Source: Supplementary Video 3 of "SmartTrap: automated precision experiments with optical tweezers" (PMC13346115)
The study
The authors build an optical tweezers instrument (two counterpropagating lasers, microfluidic chamber, neural-network image analysis) meant to run experiments without an operator, and test it on particles, DNA and red blood cells.

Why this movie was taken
It records the DNA pulling protocol. No cells are filmed. Brightfield camera view (blue LED, no fluorescence) of a chamber with a glass micropipette, which can hold a particle by suction. Two kinds of polystyrene particle are used: streptavidin-coated (about 2.2 µm) and anti-digoxigenin-coated carrying DNA (about 3.4 µm). The DNA is an end-labelled lambda-phage fragment (contour length 4.0 µm), too thin to see here. The film has successive parts: one commented run in the camera view; the full software interface with live plots, sped up; then a long continuous run at 600 times normal speed. Text overlays appear. The printed clocks differ between parts (00:00:00:00 in the first frame, 12:19:23 in the last); whether the last is elapsed time or time of day is unclear. No scale bar is visible in the frames checked.

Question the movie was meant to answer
How does the system handle particles and carry out DNA pulling on its own, once and over a long period?

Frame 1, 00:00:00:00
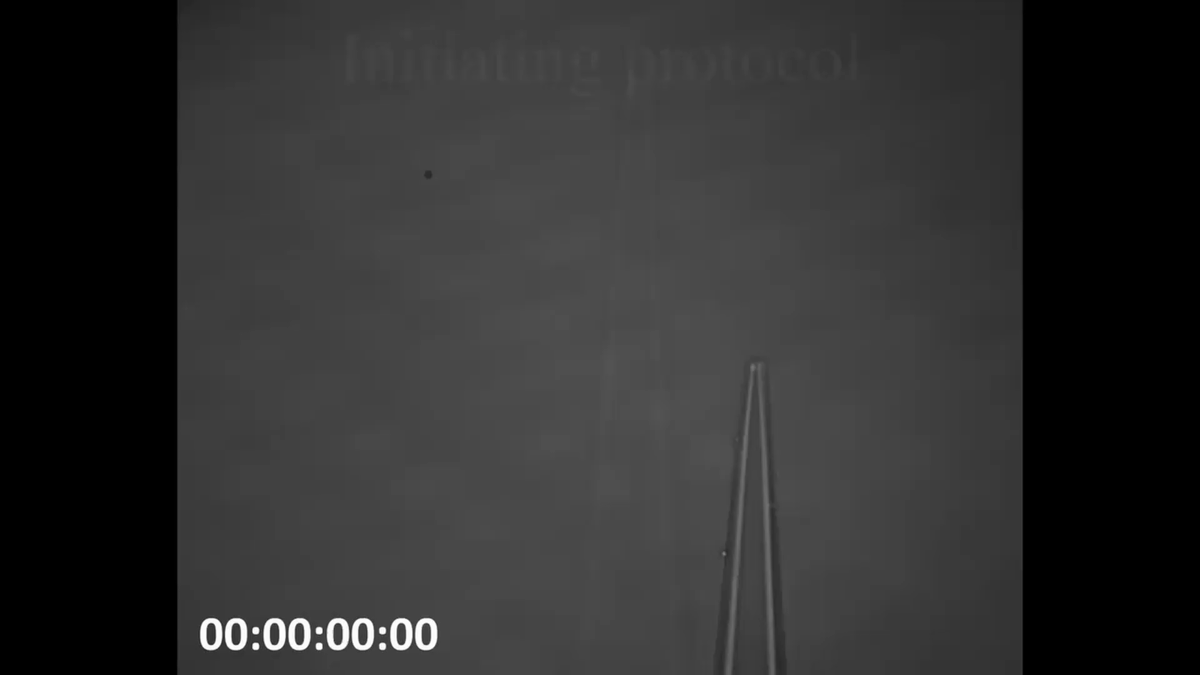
The system is a single DNA molecule to be held between two beads. The lambda-phage fragment, 4.0 µm long when fully extended, arrives on the larger bead, where anti-digoxigenin antibody grips a digoxigenin label at one end. Its free end presumably carries biotin, which the smaller bead's streptavidin would bind almost irreversibly. In the usual arrangement, pipette suction holds one bead while the laser trap holds the other and reports force as the beads separate. Relaxed DNA coils up because thermal motion favours its many bent shapes, so in other pulling work force stays low until the molecule nears its contour length, then climbs steeply; near 65 pN, torsionally unconstrained DNA overstretches. Pulling therefore probes the double helix's elasticity, and a force curve must reveal a tether too thin to see here.

At clock zero nothing is assembled: the pipette's tip is empty, and no bead pair faces it, so no DNA can yet be under tension between beads. One small dark spot lies well away from the tip; it may be a bead, but without a scale bar I cannot tell which kind, or whether it is trapped. The fading-in caption, "Initiating protocol", fits a system still waiting for its first bead.

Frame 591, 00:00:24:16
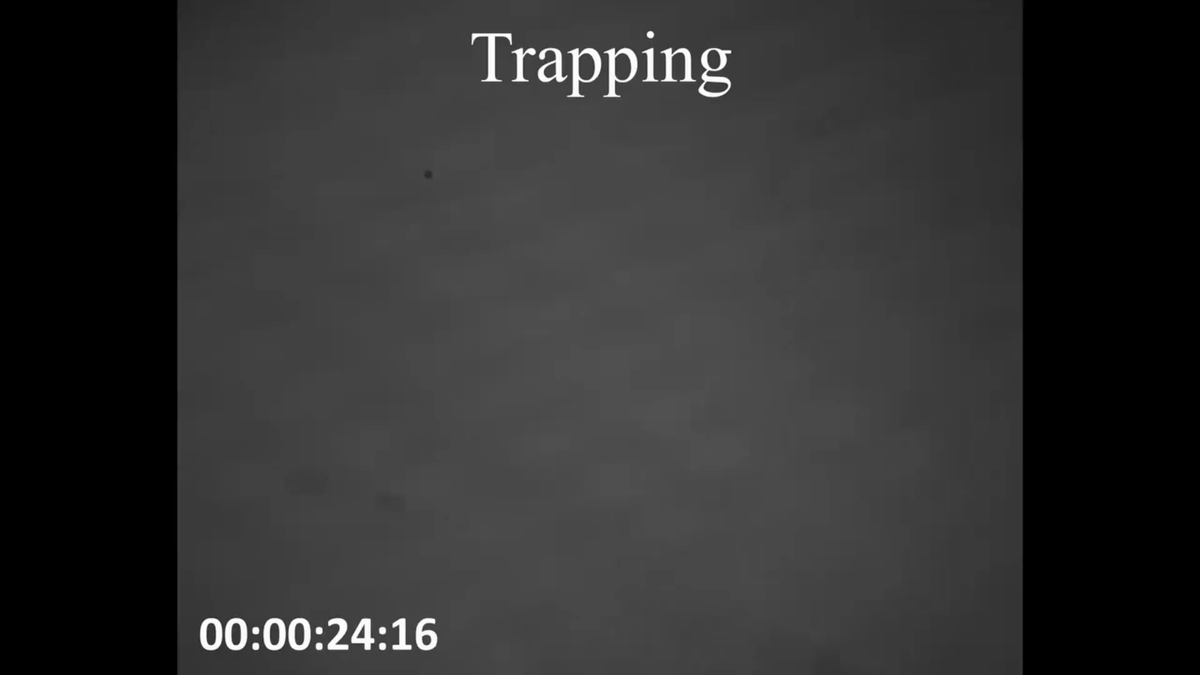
The system is still gathering its parts: no bead is held, so no DNA has been tethered. The pipette blurs, sharpens and blurs again over about 12 seconds under the caption "Focusing pipette", a search that fixes the depth of its tip, and it is gone by 15 seconds as the chamber moves toward a bead-supplying capillary. What is probably the capillary's mouth comes into view at 22 seconds, under "Flowing beads", and leaves again by 24 seconds. Flow is needed because beads this size diffuse only a couple of micrometres in ten seconds. Supplying the two kinds separately, as is usual, would also keep DNA ends from binding streptavidin before a pair is chosen.

Faint smudges and a short streak cross the field between 21 and 24 seconds, changing place from view to view, so they are probably out-of-focus beads carried by the stream. Polystyrene bends light more than water does, so a bead drifting into the laser focus would be drawn in and held.

The dark spot I took for a possible bead keeps its position while the pipette leaves, so it is almost certainly dirt in the optics.

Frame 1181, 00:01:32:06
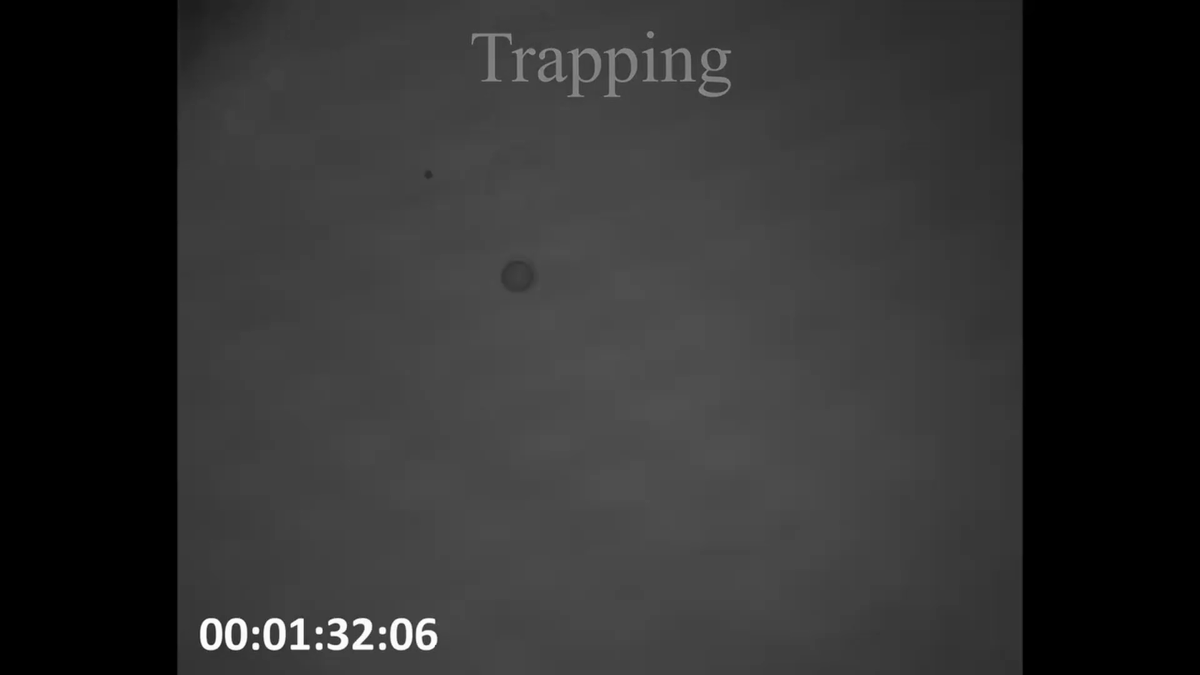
The DNA has probably now entered the experiment, carried by the second bead, while its partner waits on the pipette. The trap caught a smaller bead at about 25.7 s, with other beads drifting past, and kept it at the same spot as the pipette came into view, so the laser was holding it while the chamber moved. By 48 s the tip lay just short of the bead under "Sucking". At 49 s the bead sits on the tip and the trap is empty, so suction has overcome the laser's hold; the pipette then moves away with the bead attached.

After bead flow from the second capillary, the trap holds a bead roughly 1.3 to 1.4 times wider, caught after more than a minute of moving and waiting. Allowing for focus, that fits streptavidin first and anti-digoxigenin with DNA second. Relaxed DNA of this length has ends typically only about 0.6 µm apart, so the beads must nearly touch before its free end can reach streptavidin. No tether can exist between them yet.

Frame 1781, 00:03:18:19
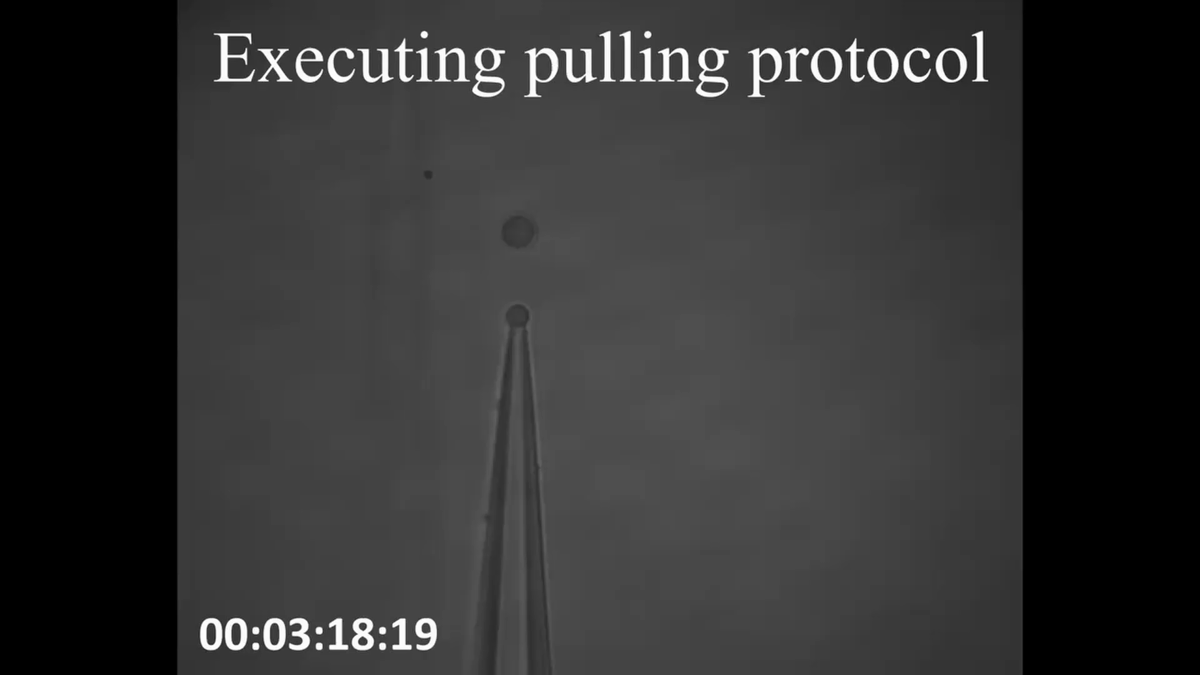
The DNA has probably become a tether between the two beads and is now being stretched. Under "Aligning beads" the smaller bead, still on the pipette, comes to the same focus as its partner. The trapped bead then approaches the still tip, and at 2 min 22 s the surfaces touch, which lets a free DNA end reach streptavidin.

As the laser pulls back, the bead moves out at about 0.27 µm/s, slows to about 0.1 µm/s near a 3 µm gap at 2 min 35 s, then speeds up to over 0.35 µm/s. The approach through the same distances showed no such stall. If the laser moved steadily, something held the bead back and then yielded, as a tether would while it stiffens and then overstretches; "Molecule detected" appears just afterwards. The DNA itself stays invisible.

The gap reaches about 5.7 µm at 2 min 45 s, closes to about 1 µm at 3 min 3 s under "Finding limits for protocol", and widens to about 5.6 µm now, with the same hesitation near 3 µm. Since 5.6 µm exceeds the 4.0 µm contour length, an intact tether would be partly overstretched, its base stacking disrupted or strands partly separated. Without a force trace, this remains an inference from bead motion.

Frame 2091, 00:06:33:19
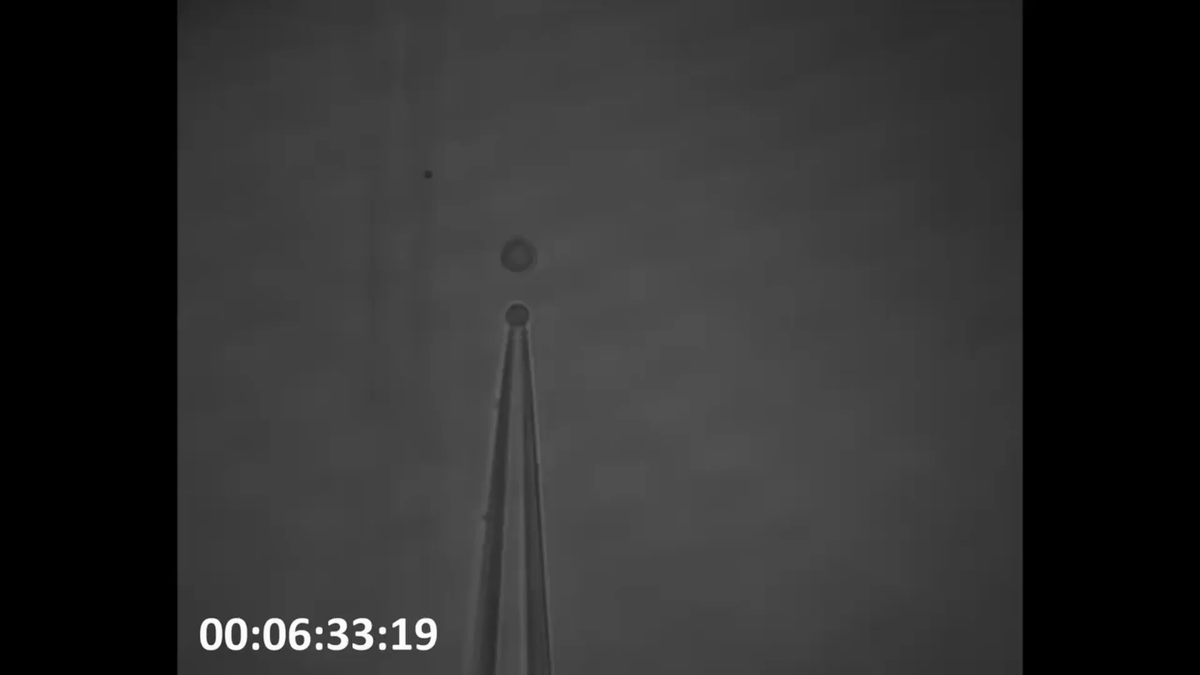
The DNA, if still tethered, is being stretched and released over and over: the laser carries the trapped bead through six full cycles in about three minutes, each lasting roughly 30 s. The pipette bead stays put while the surface gap swings between about 1.1 to 1.4 µm and 5.3 to 5.7 µm, with wide points from 3 min 18 s to 6 min 23 s. Each cycle would take an intact molecule from a slack coil, held together only by thermal bending, past its 4.0 µm contour length into partial overstretching, and then let disrupted base pairs and stacking re-form. Now the gap is about 3.3 µm and closing, early in another release; at that extension the worm-like chain model predicts well under 1 pN.

In the last three outward strokes the bead covers only about 1.1 µm in the 5 s before the gap reaches about 3.6 µm, then 2.0 µm in the next 5 s. That repeats the hesitation and give of the first pull, whereas the inward strokes are more even. It suggests the tether survived the cycling, though no force is shown. Repeating the cycle tests whether the helix recovers fully between pulls.

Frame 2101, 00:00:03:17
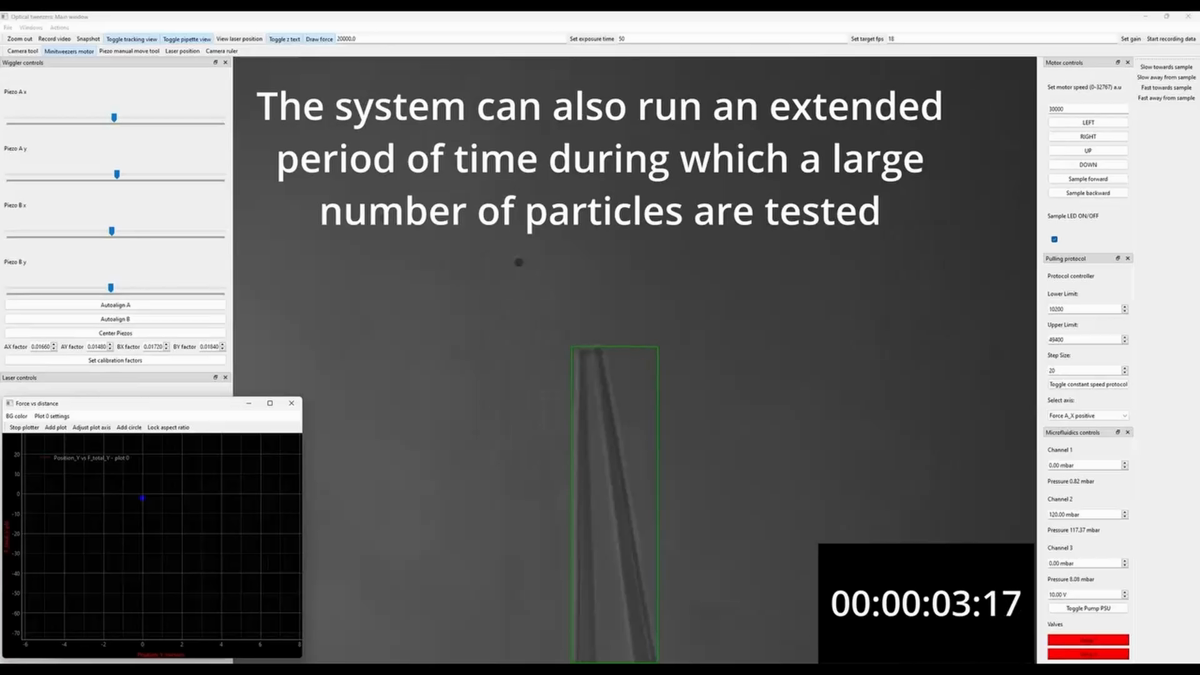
The system is back at its starting point, with no DNA held, and is about to begin a long series of molecules. The clock has restarted and the pipette's outline differs, so this is probably a separate session, and the first molecule's fate is not shown. The software has outlined the pipette, but its tip is empty. The force-distance plot shows only a point near the origin, as expected with no tether. An unboxed dark spot near the tip could again be dirt.

One fluid channel is pressurised, set to 120 mbar and reading about 117, so liquid is probably being driven into the chamber, though whether it carries beads, DNA or only buffer is not stated.

Testing many molecules matters because one tether says little: others may carry nicks or sit side by side between the same beads, which raises the force. A fresh molecule may need a fresh bead, but one coated bead could also offer several molecules in turn.

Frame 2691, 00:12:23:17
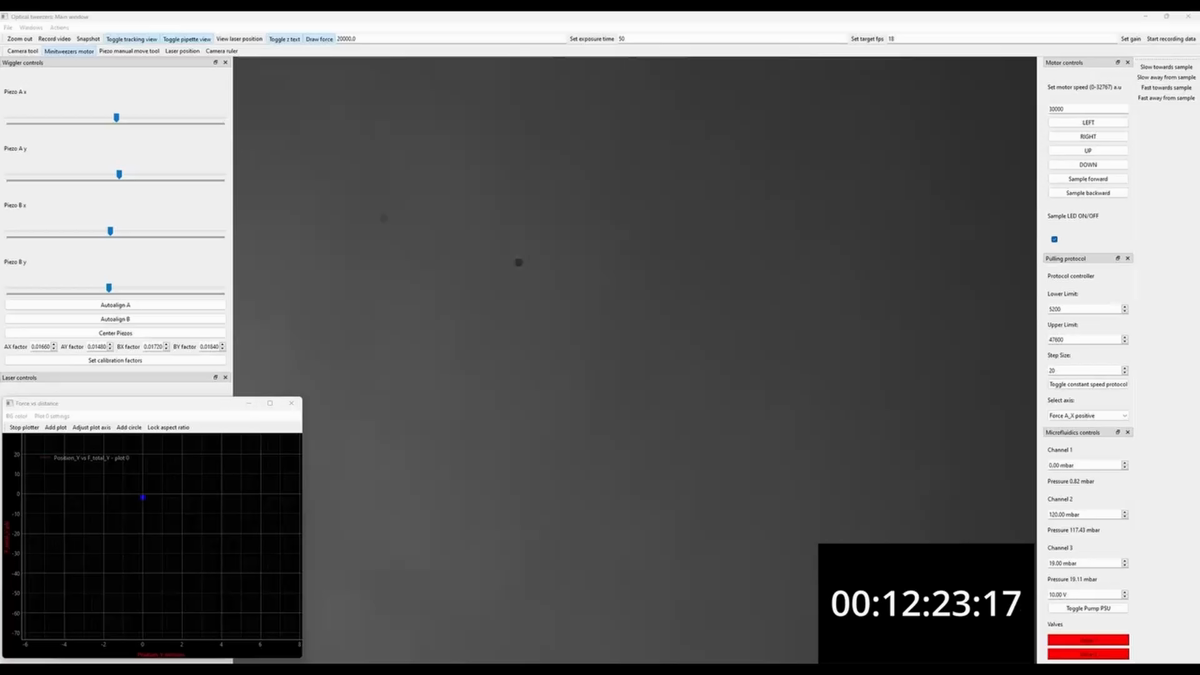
DNA was tethered, overstretched and released, and the system is now waiting for a new DNA-carrying bead. A small bead was trapped by 1 min 23 s, just after channel 1 was pressurised; large beads followed flow in channel 3. The first pair's force rose steeply beyond 70 pN without a plateau and fell abruptly to zero by 4 min 53 s, perhaps several molecules side by side. Its large bead was replaced while the pipette kept a bead.

The second pair met at about 6 min 3 s. Force first held near 10 pN with peaks near 40 and 60 pN, then dropped to zero, as if several attachments let go in turn. After another contact a tether rose smoothly and then stretched along a plateau at about 60 to 69 pN for some 3 µm of laser travel. That fits overstretching, which adds up to 70% in length at 60–70 pN (PMC4081069).

On release, force lagged well below the pull, with jagged steps near 35–48 pN. Slow re-annealing of separated strands gives such hysteresis (PMC11724298), so some strands had probably come apart. A slower cycle from about 7 min 30 s to 10 min repeated the plateau and a smoother lag.

The DNA was slack, with no break shown, when the beads left view by 10 min 23 s, so discard is more likely than rupture. Channel 3 is at 19 mbar again.

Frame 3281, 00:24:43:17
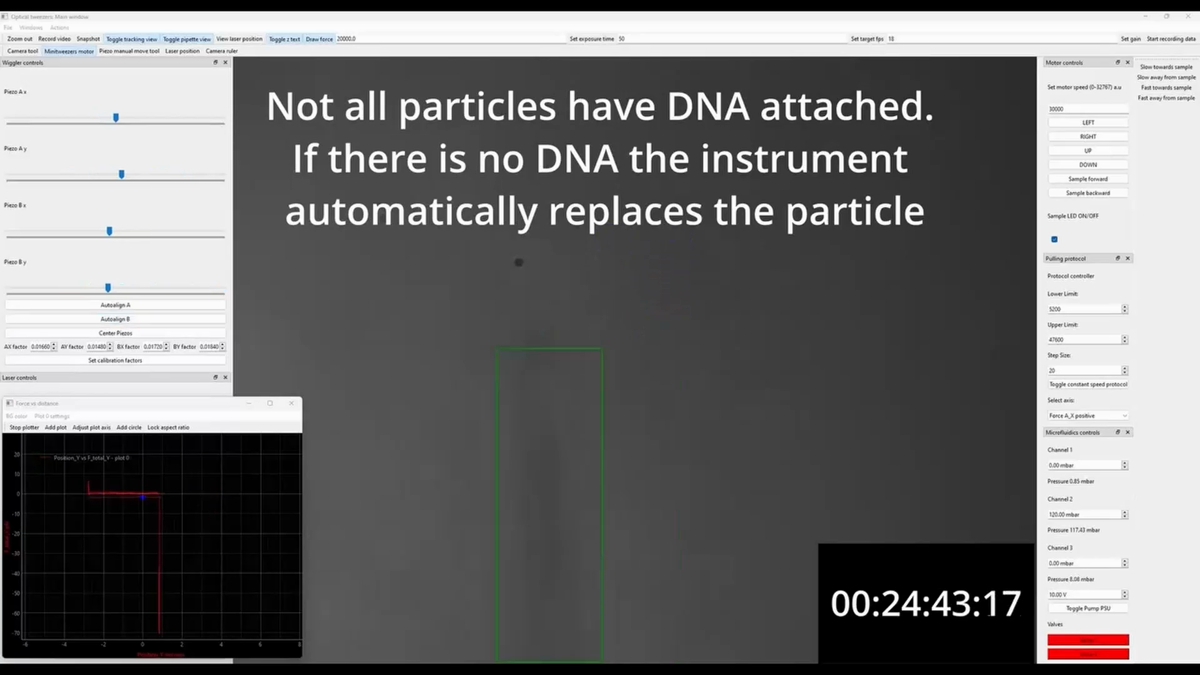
One bead pair yields several DNA tethers in turn, two of them clearly overstretched, before it stops yielding any. A new large bead is trapped by 12 min 43 s, and the pipette still carries a bead, so probably only the DNA-carrying bead was replaced. After contact, force peaks near 47 pN and is lost by 13 min 53 s. The next contact gives a steep rise, a short plateau near 63 pN and an abrupt drop to zero at 14 min 23 s while the gap is still widening. A weaker tether fails near 22 pN. By 15 min 33 s another climbs to a long plateau at 62–66 pN, over about 2.5 µm of laser travel, then also snaps. The break probably came at the antibody–digoxigenin bond: single bonds fail near 25 pN, against about 200 pN for streptavidin–biotin, and tethers using both averaged about 55 pN (PMC4191378). A strand break remains possible.

From then on, repeated contacts give flat force as the gap reopens to 5 µm or more, so no intact DNA spans it. Short force spikes near contact suggest nonspecific sticking. The beads are pulled apart and realigned at about 19 min without a visible exchange, and the captions say some beads lack DNA.

Both beads are now gone. The last trace plunges at a single position, as it did when the previous pair was discarded, so it is probably disposal.

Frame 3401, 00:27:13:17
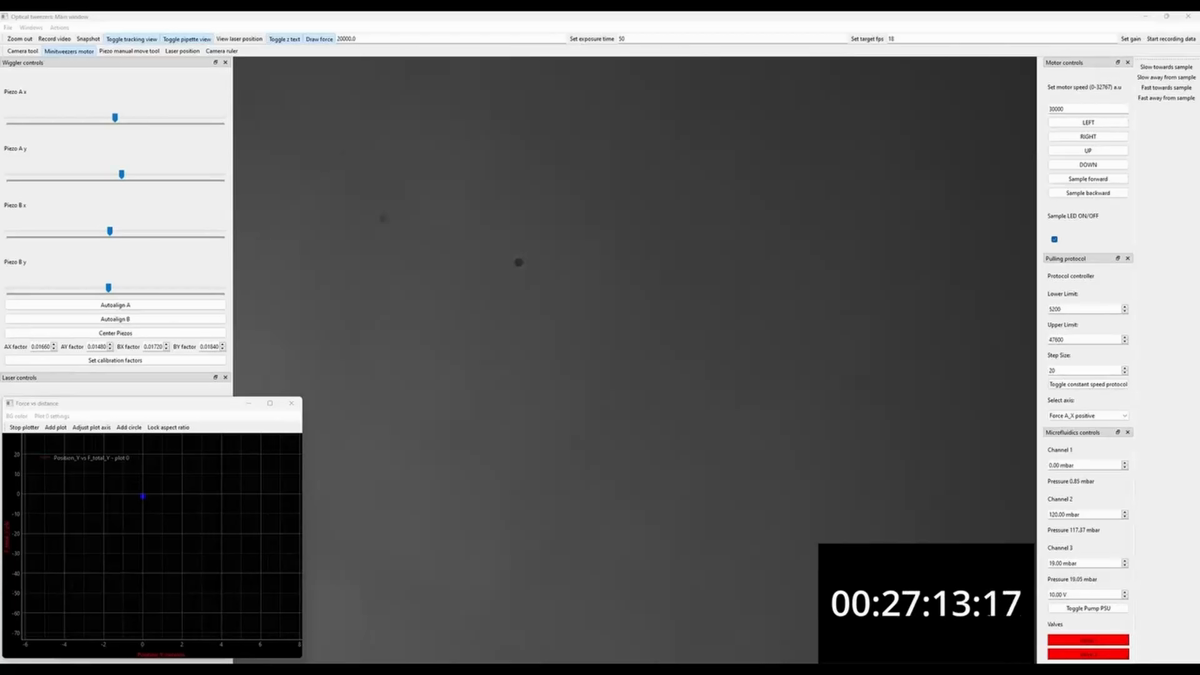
The system holds no DNA and is waiting for a new DNA-carrying bead, so the next molecule cannot be tethered yet. The blurred pipette has left the field by 25 min 3 s, the force plot has been cleared, and no bead appears in the trap in the views over the next two minutes. The chamber has probably moved to a bead-supply outlet: channel 3 is again at about 19 mbar, as it was before each large bead was caught earlier in this session, whereas the small bead followed flow in channel 1. So the system is probably replacing only the large bead, in line with the caption that a particle without DNA is exchanged. Whether the streptavidin bead is still on the pipette cannot be seen.

The laser attracts polystyrene only within roughly a micrometre or two of its focus, so capture depends on a bead passing close by. A dilute supply would make waits long and irregular, but would reduce the chance of trapping two beads at once. The faint second spot stays put despite the likely flow, so it is probably dirt rather than an arriving bead.

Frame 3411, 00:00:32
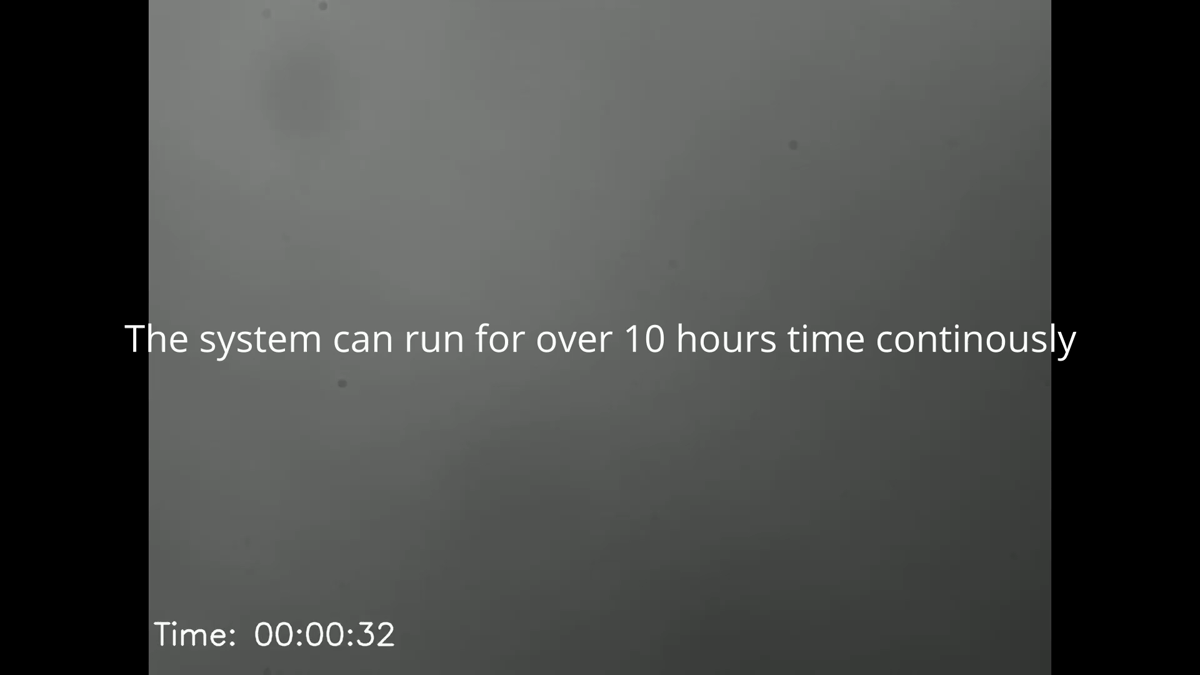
The system is again without a DNA tether, at the start of a long unattended run. The interface has given way to the camera view and the clock has restarted, so the fate of the last search for a bead is not shown. Neither pipette nor bead pair is in view. The few small spots and one broad smudge may be dirt or out-of-focus beads; one view cannot separate them.

The caption claims over 10 hours of continuous running, so a clock starting near zero is probably elapsed time. Lasting that long depends on the bead supply as much as on the DNA, which is generally stable in clean buffer. In still water the larger polystyrene beads would sink about 1 mm per hour and the smaller about half that, so supplies could thin unevenly. At 600 times speed, ten minutes pass in one second, so single stretches will barely register, and without a force plot tethers can only be inferred from bead movements.

